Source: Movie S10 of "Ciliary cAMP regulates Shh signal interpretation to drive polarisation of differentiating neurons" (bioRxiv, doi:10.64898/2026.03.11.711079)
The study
The authors film newborn neurons in cultured slices of chick embryo spinal cord and test how the primary cilium and the Shh modulators Smo and GPR161 affect Shh signalling, actin and axon formation.

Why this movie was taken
It is the control for GPR161 knockdown. Neural tube cells were electroporated with an RNAi construct against firefly luciferase that also expresses RFP (magenta, marks transfected cells), and with GBS-NLS-KikGR, a nuclear reporter of Gli-driven transcription. Neurogenin-2 was added to promote differentiation. KikGR is made green and is switched to red by photoconversion, so green appearing afterwards reports newly made reporter. Photoconverted KikGR is red too, so it may add to the magenta. Left: magenta and green merged; right: green alone. The opening image is labelled "Pre-photoconversion"; later images carry a clock, apparently h:min, ending at 11:50. Widefield stacks were taken every 5 or 10 min (probably 10 min here). No scale bar is visible in the frames supplied.

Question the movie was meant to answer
After photoconversion, does green reporter signal return in the control neuron's nucleus or not, and what does the cell's shape do meanwhile?

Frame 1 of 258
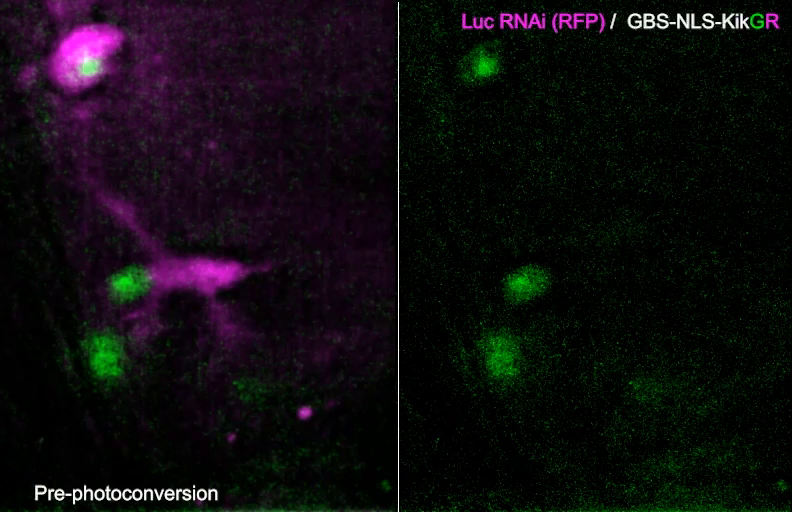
These cells are newborn neurons and neighbours in a chick spinal cord slice, pushed to differentiate by Neurogenin-2. In other work, Shh enriches Smo in the primary cilium and makes GPR161 leave, lowering ciliary PKA activity so that Gli proteins activate their targets (PMC13289941). Newborn chick neurons break this pattern: they lose Gli reporter activity as they detach from the apical surface, then rebuild a cilium that gathers both GPR161 and Smo and is thought to use Shh without Gli to drive the axon (PMC7252506). Firefly luciferase RNAi has no target here, so this switch should be intact, giving the baseline for GPR161 knockdown.

The uppermost RFP-positive cell has a rounded body and carries KikGR in a compact spot, presumably its nucleus, so it has had Gli-driven transcription at some point. A faint RFP-positive process runs from below the body to a broad, RFP-rich structure with several short projections and no KikGR of its own. This is probably the neuron's axon and growth cone, although a touching cell is not excluded. Two other nuclei have KikGR with little RFP, probably because the cells took up the plasmids unequally.

KikGR is a stable protein, so this signal records past output and cannot show whether Gli is still active. Photoconversion will reset the unconverted pool, so any that returns must come from new synthesis, probably reflecting continued Gli activity or leftover reporter mRNA.

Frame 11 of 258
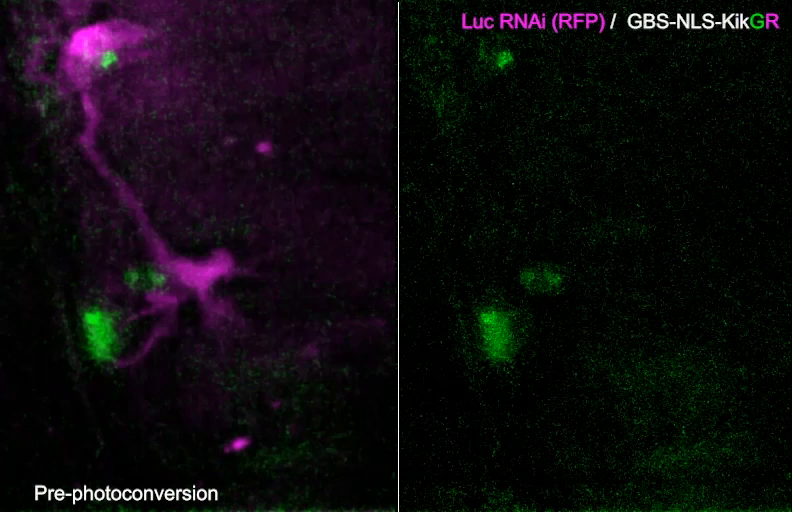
The neuron's axon is now clear as one continuous process from the rounded body to the branched growth cone, which strengthens the link already traceable along the same path. The clearer shaft may come from better focus or more RFP in it rather than new axon growth, because its far end has barely moved.

The growth cone has gone from elongated to more compact and multi-branched, with thin curved projections reaching toward a neighbouring nucleus. In other neurons, actin-driven protrusion and retraction remodel growth cones this way.

The neuron's KikGR spot is smaller, about 60% as bright and at the edge of its body, and one neighbouring nucleus has dimmed by more than half while the other keeps its brightness. General bleaching would dim all three, so movement of the nuclei or a change of plane is likelier; the elapsed time is unknown, and the loss does not show that Gli output has fallen.

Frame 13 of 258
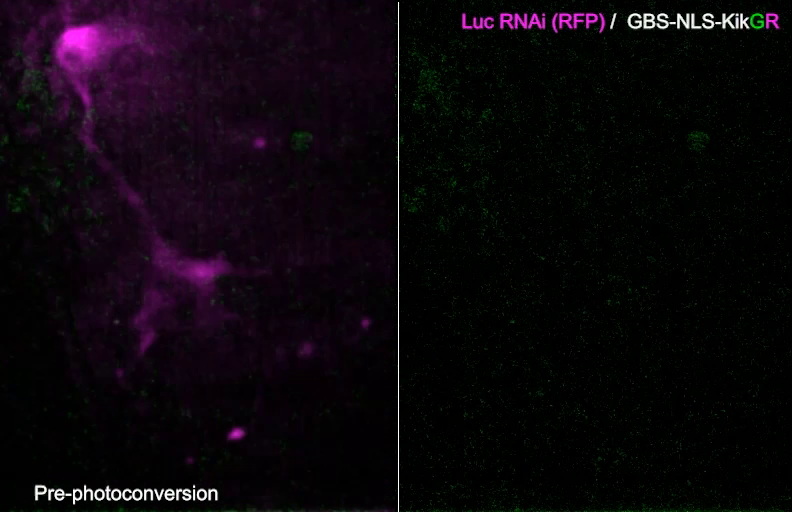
All three KikGR-positive nuclei, including the neuron's own, lose their unconverted signal in a single step. That is too abrupt for Gli switching off, because a stable reporter would fade gradually. Loss of focus cannot explain it, since all three go together while the axon and growth cone stay in view. Photoconversion is the likeliest cause, and the pre-photoconversion label has probably just been left on. Tissue background in the KikGR channel also falls about threefold, so bleaching or display scaling may add to the drop, but the nuclei lose more than tenfold. The neighbouring nuclei do not appear in the RFP channel, where converted KikGR might show, so bleaching by the conversion light is not excluded. A faint KikGR nucleus now visible in another cell suggests incomplete conversion or weak display. This dark nucleus is the baseline for detecting new synthesis.

The neuron keeps its long process between cell body and growth cone. The growth cone has changed shape: its thin curved projections are replaced by one broader branch, and its centre is narrower. Actin-driven protrusion and retraction probably underlie this, but RFP is dimmer overall, so some fine projections may simply be undetected.

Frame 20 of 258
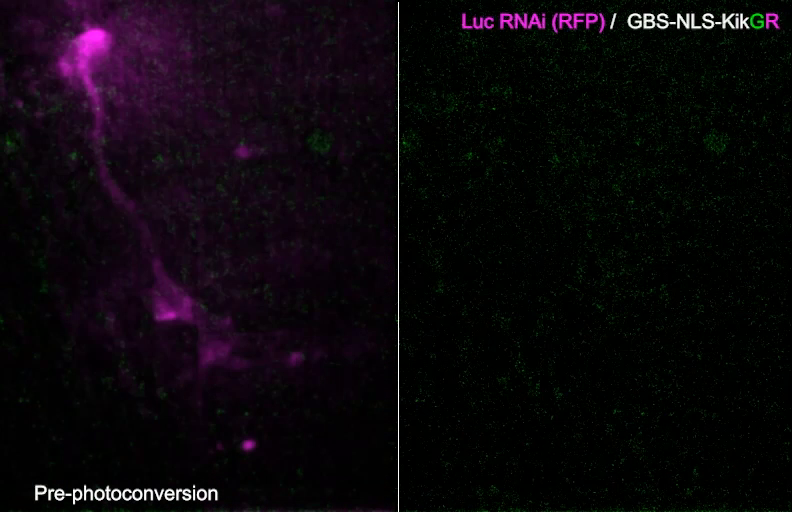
The neuron is probably advancing its axon tip. The unbranched part of the process lengthens away from the cell body, and the growth cone moves with its end by more than the slight drift shared by nearby cells. This makes it unlikely that the structure is a separate touching cell. The sideways branch is lost, and the tip first reforms as several short lobes, then as two main ones arranged roughly along the line of growth. Most likely, actin-driven protrusion continues ahead while microtubules stabilise the shaft behind, though neither is labelled here.

The cell body looks narrower, and the RFP-poor hollow that may have marked its nucleus is no longer visible. Rotation or a focus change could explain this as well as real reshaping.

The neuron shows no lasting return of nuclear KikGR, while a neighbouring nucleus stays faintly positive. If conversion happened at the one-step loss, little time has passed, so this absence cannot yet be read as low Gli output.

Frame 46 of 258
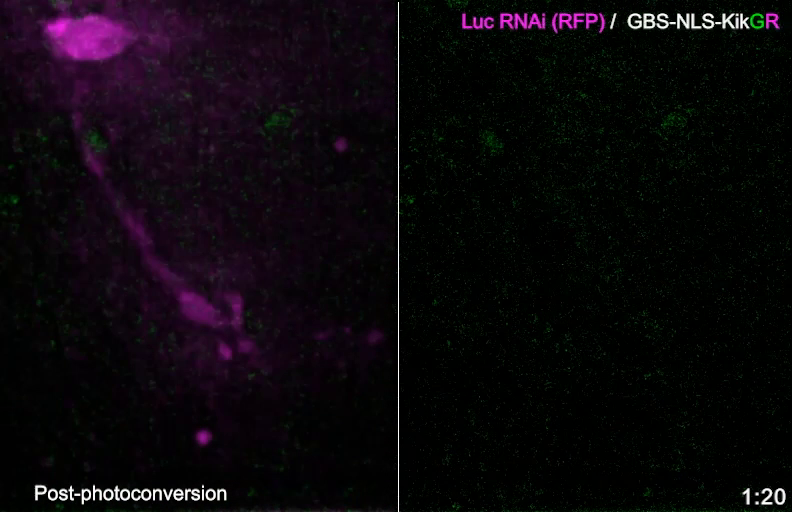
The neuron extends its axon tip, then abruptly loses the leading part. The growth cone keeps two parts, a proximal swelling and a distal lobe, and the lobe moves outward by more than half a body width between 0:00 and 1:10. By 1:20 it is gone, leaving a plumper swelling with a short curved lobe and small RFP-positive pieces just ahead. Probably the leading part retracted or partly broke up while the microtubule-supported shaft held, though defocus could hide the connection.

The shaft behind also beads: several swellings stand along it at 0:20-0:30, and it is smooth by 0:50. They keep their places rather than run to the tip, so local pooling of cytoplasm or membrane fits better than a travelling wave.

The cell body appears abruptly as a broad spindle lying across the axon's line. This is probably partly a focus shift, since it was blurred at 1:00, but rotation or reshaping may contribute.

The neuron shows no lasting KikGR return by 1:20, which may be too early for new protein to mature. A small spot at the axon base at 0:50 is under a fifth of the original brightness and has faded by 1:00. The label changes over an unchanged image and the faint neighbouring nucleus shows no second loss, so conversion had probably already happened.

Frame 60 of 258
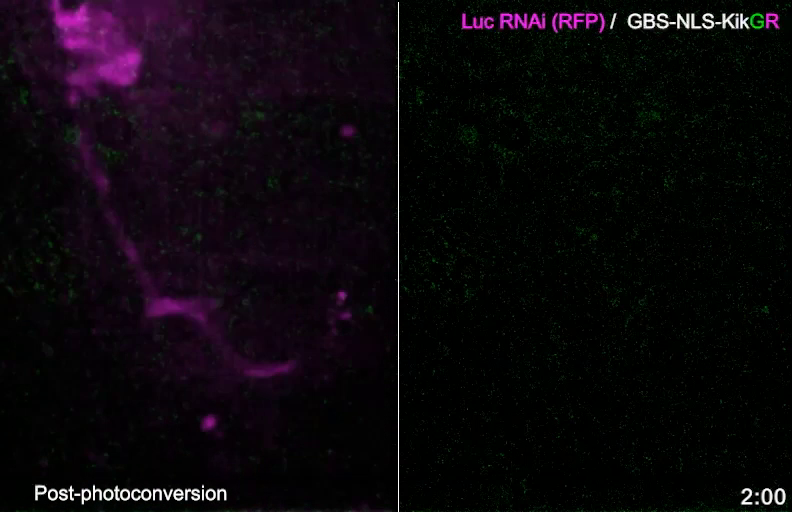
The axon regains a forward tip after briefly collapsing to one tapered swelling at 1:30. By 1:40 a thin segment extends past that point and forks at its end. By 2:00 its tip has turned sideways into a curved, pointed process. The loss of the distal lobe noted at 1:20 was therefore short-lived, whether it reflected retraction or defocus.

The axon also carries a separate swelling behind the tip. It appears midway along the shaft at 1:40, and a larger, flattened one lies closer to the tip from 1:50. This resembles the actin-rich waves that travel down axons in other neurons, but a bead remains near the first position at 1:50, so these may be separate swellings. RFP cannot show actin.

The cell body changes from a spindle lying across the axon's line to a bulkier, angular, lobed form, probably through cortical contraction and protrusion, with focus contributing.

The neuron shows no clear nuclear KikGR return by 2:00. Faint KikGR remains in neighbouring nuclei, so Gli output in this neuron is still unresolved.

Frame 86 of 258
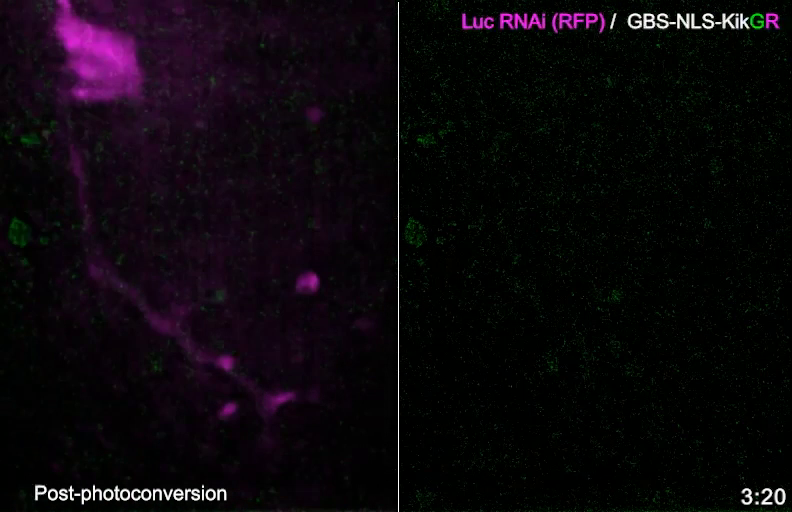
The neuron keeps its axon and remodels its tip, with only modest net advance. The tip straightens out of its sideways curve into line with the shaft, becoming tapered by 2:40, broader and splayed at 2:50, compact at 3:00 and forked at 3:20. This probably reflects local actin-driven protrusion and retraction. The shaft bows and beads, and one swelling bears a short side projection by 3:20. The beads do not trace a clear run toward the tip, so these frames do not establish a travelling wave.

The cell body loses its lobes and becomes a more compact, angular block, probably through cortical contraction, though focus may contribute.

The neuron shows no sustained nuclear KikGR return by 3:20, but a compact spot does appear over the rear of its body at 2:30, reaches about a third of the original brightness at 2:40 and is gone at 2:50. Newly made stable reporter should not vanish in 10 min. Other KikGR-positive nuclei travel past just beside the body at 2:20-2:40, so a neighbour crossing over it is the likeliest source, though the neuron's own nucleus turning out of focus is possible. Nuclei on the other side of the axon become clearer from 2:40 but flicker; they lack obvious RFP and so are probably neighbours. The neuron's own result fits low Gli output, but weak signal or slow maturation remains possible.

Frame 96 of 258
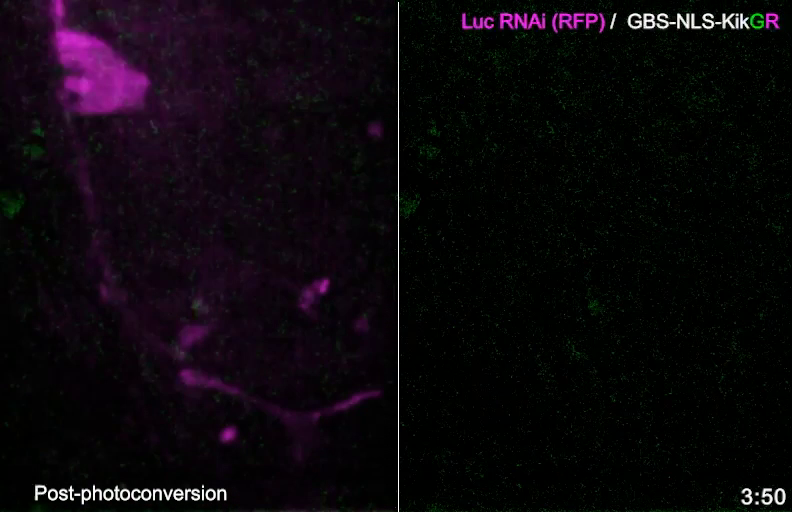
The neuron is favouring one arm of its forked growth cone, so the axon tip now grows sideways from its earlier line. The short arm at 3:20 lengthens at each time point through 3:50, becoming a slender, tapered process, while the other arm stays short and faint. The tip moves further than the fork, which fits real extension on top of the drift seen in neighbouring cells. Probably actin-driven protrusion persists in the favoured arm and microtubules enter it, as in growth cone turning elsewhere.

The shaft gathers RFP into a rounded swelling by 3:40. By 3:50 a blunt thickening marks the start of the brighter distal segment, with a separate patch beside it. The fainter stretch behind is more likely thin or out of focus than severed.

The cell body changes from a block to a wedge pointing away from the axon, with a notch on its axonal side, suggesting cortical remodelling or rotation.

The neuron shows no sustained KikGR return by 3:50; pale patches over its body at 3:40 do not persist, while neighbours remain weakly positive.

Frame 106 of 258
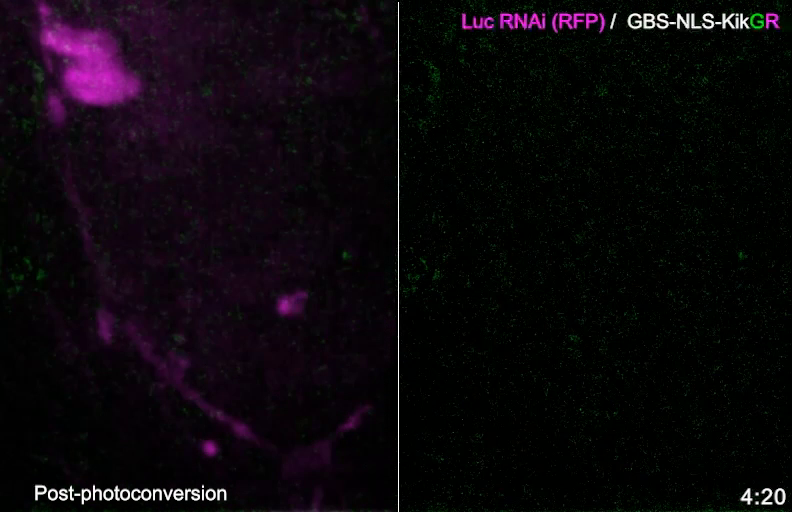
The neuron stops extending its sideways arm and spreads its growth cone at the fork, so the turn seen at 3:50 is not yet a settled choice. The arm shortens by about a quarter and thickens at its tip by 4:10, then dims near the fork without disappearing. By 4:20 the fork broadens into a flattened patch with a faint forward projection. The fork has moved ahead about three times as far as a nearby RFP-positive piece, more than drift alone explains. Protrusion is probably competing between branches, though focus could dim the arm.

The shaft is continuous from the swelling to the fork at 4:00 and 4:10, supporting defocus or thinness over severing. One swelling grows a side lobe at 4:10, then shrinks.

The cell body rounds into a hollowed C, then narrows obliquely and becomes two-lobed, leaving a small RFP-positive piece beside the axon base. A faint strand may link this piece to the upper process, suggesting that the body has pulled away from the axon's base rather than shed a fragment.

The neuron still shows no lasting KikGR return. A small patch at the rear edge of its body at 4:00, about 15% of the original brightness, weakens by 4:20, and neighbouring nuclei brighten and fade over the same time, so passing neighbours or focus changes are likelier than new reporter.

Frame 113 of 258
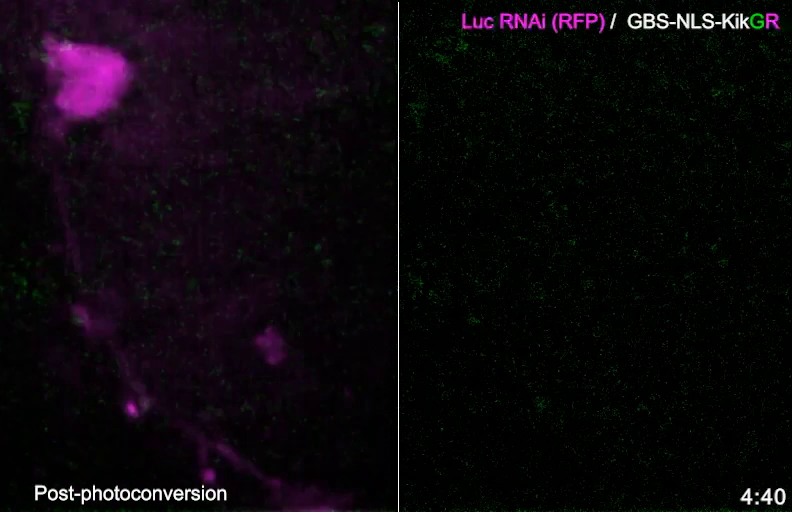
The neuron keeps both parts of its growth cone at 4:30, then is left with the forward one. At 4:30 the sideways arm is long again, runs smoothly into the shaft and hooks back toward the level of the cell body, while a broad, fainter patch still spreads from the fork. By 4:40 the arm is no longer visible and the axon ends in a broad, splayed patch, partly outside the field. The fork or patch moves ahead by about twice the distance of a nearby RFP-positive piece, which suggests some real advance along the axon's earlier line. Probably the arm retracted or lost focus while actin-driven spreading continued at the fork.

The cell body draws its two lobes into a wedge, then a compact, notched form. The piece by the axon base now blends into the body, further arguing against shedding.

Faint KikGR appears at the body's rear edge at 4:30 and 4:40, but it is small, partly lies outside the body and is about 15% of the original brightness. Similar pale patches lie along the axon, where a nuclear reporter is not expected, so background or a neighbour is likelier than renewed Gli output.

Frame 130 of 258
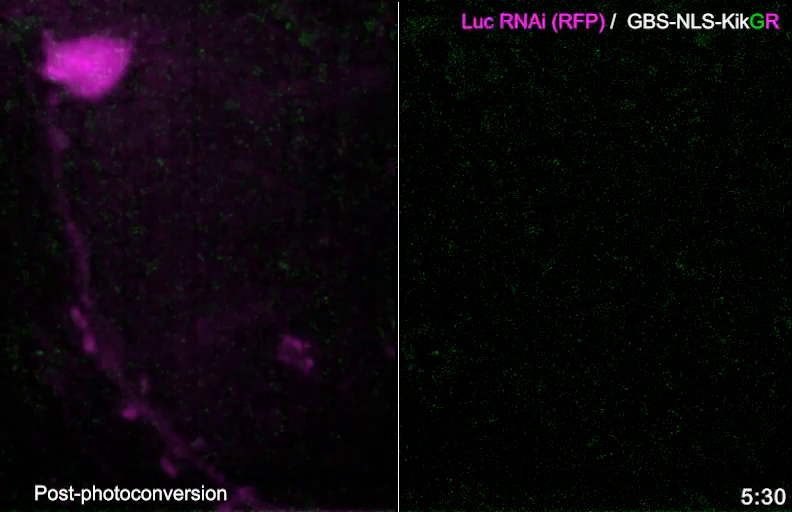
The neuron holds its axon while its cell body shortens along the axon's line. The body tapers toward the axon at 4:50, turns blocky at 5:00, and by 5:20-5:30 is a flat-topped dome whose axonal edge has drawn back. Meanwhile the small RFP-positive patch at the axon base stays nearly in place and reappears on a traceable shaft. This supports the body having pulled back from a thin axon base, probably through cortical contraction, though rotation or focus could contribute.

The shaft is nearly smooth at 4:50. Swellings are then evident again from 5:00, mostly at similar places along it, fitting local pools of cytoplasm or membrane better than a wave running to the tip. The axon reaches the edge of the field and the splayed end is no longer clear, so growth or retraction there cannot be judged.

The neuron shows no nuclear KikGR return by 5:30, and the faint signal at the body's edge never becomes a nucleus, consistent with low Gli output or reporter below detection.

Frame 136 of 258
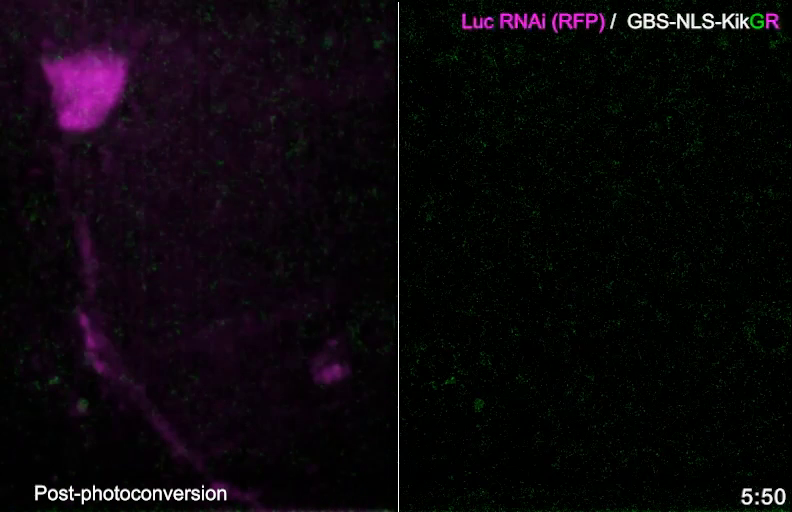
The neuron sends its cell body back toward the axon, reversing the earlier pull-back. The flat-topped dome becomes a teardrop tapering toward the axon at 5:40, then a blunt wedge at 5:50. Its leading edge advances more than nearby RFP-positive structures drift, and its rear edge follows by less, so the body both elongates and shifts. Cortical contraction behind and protrusion in front could drive this, though rotation remains possible.

The axon base fades: its RFP-positive patch is faint at 5:40 and indistinct by 5:50, leaving a gap before the mid-shaft. The aligned, persistent shaft beyond favours thinning or defocus over severing. Farther out, most swellings smooth away, leaving one elongated thickening. These swellings are therefore transient, perhaps because membrane or cytoplasm redistributes.

The neuron shows no nuclear KikGR return by 5:50. A small, faint KikGR spot beside the distal axon is well away from the body, so it may belong to a neighbour and does not indicate Gli output in this neuron.

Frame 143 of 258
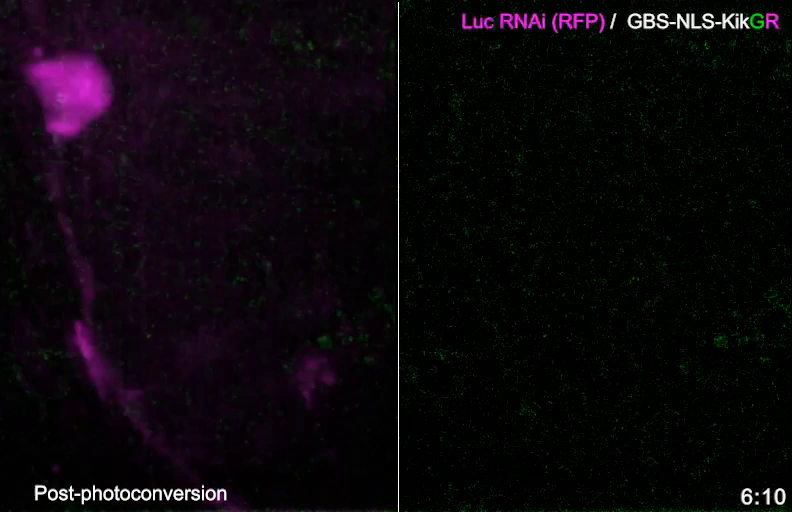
The neuron briefly rounds up and then repolarises toward its axon. Its wedge-shaped body becomes a smooth oval at 6:00, and by 6:10 it has a narrow foot at the axon base, a pointed rear corner and one bulging side. Probably cortical tension rises all round, then relaxes locally, though rotation could contribute. The body shifts about as far as the nearby RFP-positive piece, so it does not continue the advance seen at 5:50. A small RFP-positive dot persists by its rear corner, perhaps a short protrusion or bleb.

The axon base becomes traceable again, faintly at 6:00 and more clearly from the foot at 6:10, so the earlier gap was thinning or defocus. Several swellings appear beyond the mid-shaft at 6:00, then give way to one elongated thickening by 6:10, fitting rapid redistribution of cytoplasm or membrane.

The neuron shows no nuclear KikGR return by 6:10. The spot beside the distal axon is gone, and a diffuse patch near the separate RFP-positive piece probably belongs to a neighbour or is background.

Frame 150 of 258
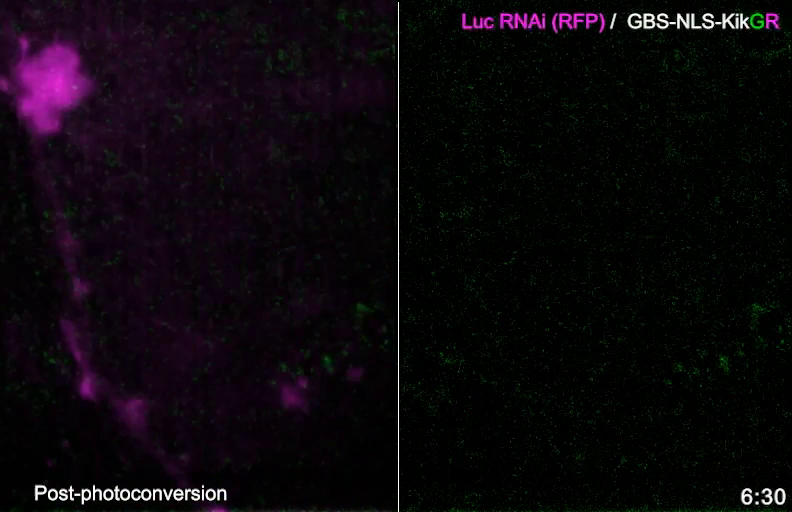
The neuron rounds up again, then pushes out several lobes. By 6:20 its foot and one-sided bulge have merged into a nearly round body with a knobby rear corner. By 6:30 the body carries blunt lobes all round, including one toward the axon. Cortical contraction followed by local blebbing or actin-driven protrusion would fit this speed. Blebbing can also signal stress or early death, but this cell has recovered from a lobed form before. The dot by the rear corner now looks like a short stalk joined to the body, favouring a protrusion over a shed fragment. The body's sideways shift is shared with the axon and the separate RFP-positive piece, so it is mostly drift.

The axon persists, with a smooth proximal shaft at 6:20. By 6:30 its base is fainter and its RFP is concentrated in compact beads at either side of the elongated thickening and farther out, again suggesting redistribution of cytoplasm or membrane.

The neuron shows no nuclear KikGR return by 6:30.

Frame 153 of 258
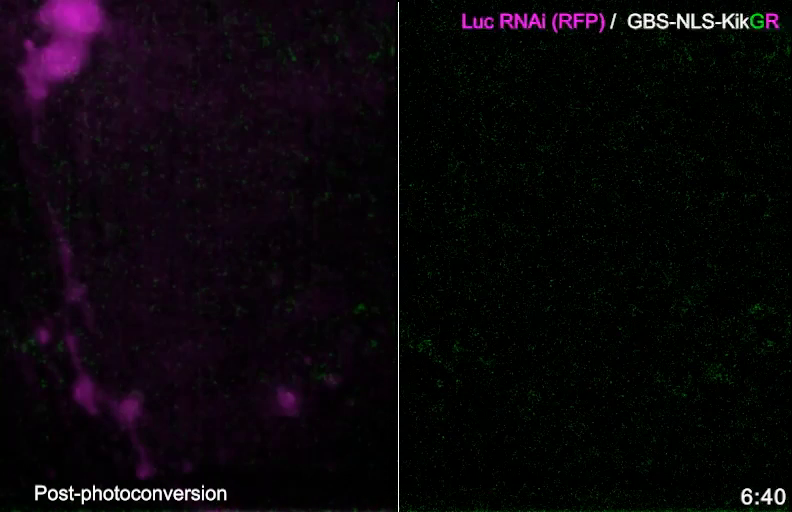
The neuron draws its cell body away from the axon and stretches it along that axis. Within one time point the many-lobed body becomes elongated and two-lobed with a waist, and both its axonal edge and its far side shift away from the axon. The axon swellings and the separate RFP-positive piece barely move, so this is not drift. Probably cortical contraction drives cytoplasm, and perhaps the nucleus, into the far lobe, now partly outside the field; rotation could contribute. A similar two-lobed form resolved after 4:20, so division need not be invoked.

A faint thread still leaves the axonal lobe toward the shaft, suggesting that the axon base thins as the body withdraws. Farther out, the two larger swellings round up in place, and the segment beyond them now takes a different course to a small bulb. This could be distal retraction or reorientation, or another branch entering focus.

The visible body shows no nuclear KikGR return at 6:40, but a nucleus in its cropped part could be missed.

